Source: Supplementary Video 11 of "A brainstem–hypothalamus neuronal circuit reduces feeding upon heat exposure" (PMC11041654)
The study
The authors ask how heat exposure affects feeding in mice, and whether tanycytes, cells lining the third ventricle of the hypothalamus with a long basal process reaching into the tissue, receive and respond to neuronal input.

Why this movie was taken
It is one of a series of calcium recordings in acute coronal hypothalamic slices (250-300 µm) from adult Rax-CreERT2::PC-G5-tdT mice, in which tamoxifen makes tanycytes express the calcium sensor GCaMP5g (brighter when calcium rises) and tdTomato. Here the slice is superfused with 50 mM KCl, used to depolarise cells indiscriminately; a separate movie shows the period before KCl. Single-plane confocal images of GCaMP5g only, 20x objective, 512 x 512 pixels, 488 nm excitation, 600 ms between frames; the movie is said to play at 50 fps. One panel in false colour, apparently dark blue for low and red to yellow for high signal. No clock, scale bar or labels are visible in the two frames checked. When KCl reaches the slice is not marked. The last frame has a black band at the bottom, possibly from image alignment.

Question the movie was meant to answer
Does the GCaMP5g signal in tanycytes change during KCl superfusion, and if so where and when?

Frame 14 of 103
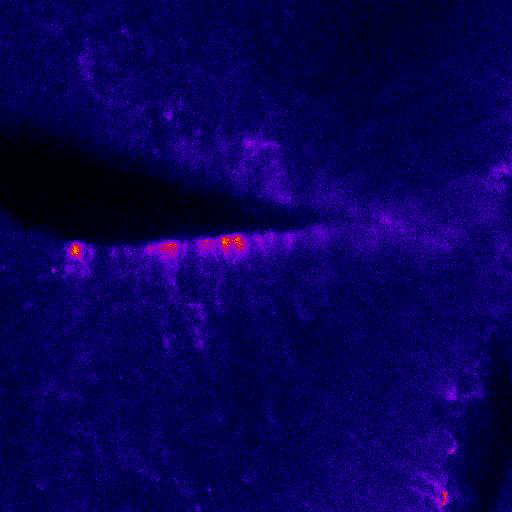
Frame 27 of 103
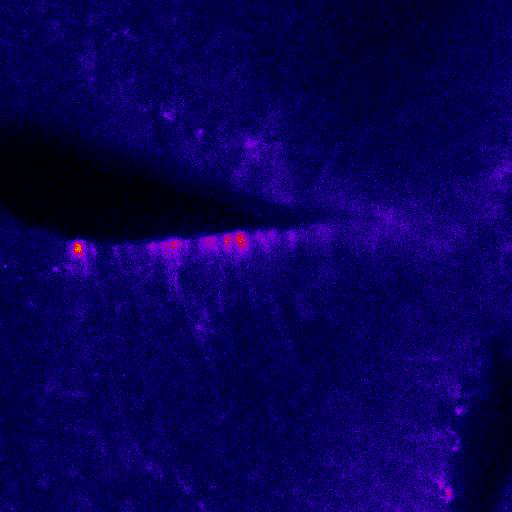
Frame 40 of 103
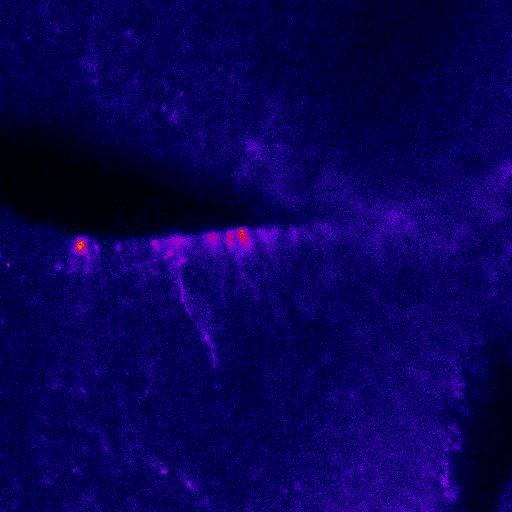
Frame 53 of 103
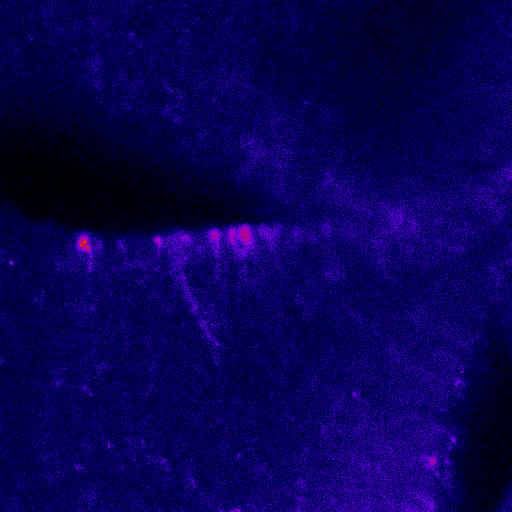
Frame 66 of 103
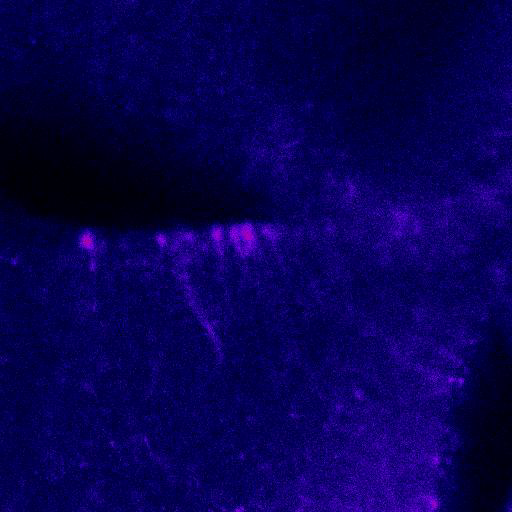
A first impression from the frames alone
Calcium event travels along one basal process toward the ventricle without a somatic rise. Seen: the process is hazy at frame 35. At frame 40 it is a thin continuous line that includes its deep end. At frame 41 the inner half is brightest, with a compact spot just under the cell-body layer, and it has faded by frame 44. The somata above do not flare. Earlier note-taking saw the deep stretch light first, at frame 39. Established: tanycyte processes carry swellings and boutons that contact neurons and vessels (PMC7818493), and tanycytes raise calcium to transmitters (PMC3605593). Inference: input reaching the process deep in the tissue could start regenerative calcium release that moves toward the soma but stops short of it, or the soma lies out of plane. This is the closest the movie comes to a distal-input signature, but it is a single clear wave sampled over two or three frames.

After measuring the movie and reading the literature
One tanycyte fibre lights up deep end first
In a mouse hypothalamic slice bathed in high potassium, one long fibre running from the lining of the brain ventricle lit up deep in the tissue first and about a second later in its part nearest the ventricle; this was seen once, and another event in the same fibre spread the opposite way.

Tanycytes line the third ventricle and send a long process into the hypothalamus. The source paper argues that neurons contact and excite them, so it matters whether activity can begin out in the process. The first reader pointed to one fibre in the KCl movie.

What could not be tested comes first: there is no tdTomato channel, depth stack, faster sampling or blocker in KCl. Cause, mechanism and even the position of the cell body are therefore open.

The event itself is real: one event, one fibre, one slice. After undoing the colours and drift, the deep third of the fibre doubles at frame 39 and is nearly off at 41; the inner part and a spot below the cell layer peak at 41 and fade by 43. The lit centre moves from 41 px outward of the middle to 24 px inward of it in two frames. Wall cells do not rise, and displaced paths are mostly flat. It is the longest event in the movie, 120 px against 46.

Several results count against a simple inward wave. The middle is dark at frame 40 when the inner part has already begun. A structure touching mid-fibre flashes before, at frames 36-38. An event in the same fibre at 61-65 spreads outward, and a strong deep event at 80-81 has no inner response. Directions of the other long events on this bank are mixed. A shift test favours coupling, none of 90 shifts being as strong, but it rests on one pair chosen after it was seen.

No ordered, process-long event was found in the movies before KCl, with PTX, PTX+TTX or AMPA, though each has its own slice plane and only the first is the same slice. KCl depolarises all cells, so these comparisons do not identify neuronal input.

The authors print the event: by eye, the lower KCl panel of Extended Data Fig. 7d is frame 41. They write of 'Ca2+ waves' and, for evoked action potentials, of waves through a single filament; no direction or speed was found. The nearest measurement opened is a soma-triggered wave running outward along tanycyte processes at 2.4 µm/s. What is left as new is the deep-first order and, if the figure's scale bar holds, about 19-37 µm/s, in a single event. Spread from processes to soma is known in astrocytes, and separate compartments in Müller glia.

Verdict: a genuine deep-before-shallow transient, n = 1. Two linked segments are likelier than chance succession, but a distal origin is not shown. Fast line scans with tdTomato, TTX and NBQX would decide.

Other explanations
1. Two segments or two processes meeting in the plane, firing separately in succession: about 25%. For: segment-only events (80-81, 94), the dark gap at frame 40. Against: alignment and size. With so few events, chance is not excluded.
2. Start at mid-fibre, where a touching structure flashed at 36-38, with spread both ways, hence no distal origin: about 20%, overlapping the best reading. Frames 600 ms apart cannot settle it.
3. The fibre belongs to a labelled neuron or other cell: about 10%; no reference channel.
4. Focus, motion, debris: under 5%. Registration 0.1-0.2 px per frame, wall ROIs steady, fixed fibre shape.
5. Row-scan lag: at most about 0.17 s (inference), too short.

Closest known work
PMC7322081 (opened), nearest: release triggered in a single tanycyte soma travels down its process at 2.4 µm/s (n = 13) and between cells at 1.2 µm/s. Same: spread along one tanycyte process. Left as new: the deep-first order and the roughly tenfold faster rate, in one event.
PMC11041654, the source (opened): same event as a still; 'waves' through a filament, no direction found.
PMC3605593 (opened): review; waves along the cell layer; glucose wave began in the layer and spread into tissue.
PMC8806189 (opened): Müller glia have separate stalk and side-process calcium compartments driven by neuronal activity; other cell.
PMC11089000 (opened): hippocampal astrocytes, average spread from distal processes to soma over seconds; same direction, other cell.
PMC8706707, PMC5052029: abstract openings only, not opened.

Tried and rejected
Came out against: consistent inward direction. With the axis sign fixed, lower-bank multi-frame components were mixed: inward at 39-42 (-.62), 78-80 (-.69), 64-65 (-.34); outward at 61-65 (.80), 33-37 (.51) and weakly 75-78 (.21); none at 12-16 (0). The direction signs in a check are arbitrary (axis sign not fixed) and are not used; a check replaces them.
Other movies: PTX 112 events, 0 >=40 px; two of its 25-31 px components showed ordered drift (|corr| .60 and .82) along an axis parallel to the wall, not along a process. AMPA frames 1-150: two components >=40 px at 52-58; one had its centroid move up to 18 px with corr .16, the other -.04; frames 151-300: 20 events, 0 >=40 px. PTX+TTX 14 events, 0 >=40 px.
Focus or motion jump rejected. Simultaneous or outward onset, the reader's refuter, rejected for deep versus inner parts of this event; smooth continuous travel not supported. Seven literature searches found no inward tanycyte wave; that is not proof of absence.

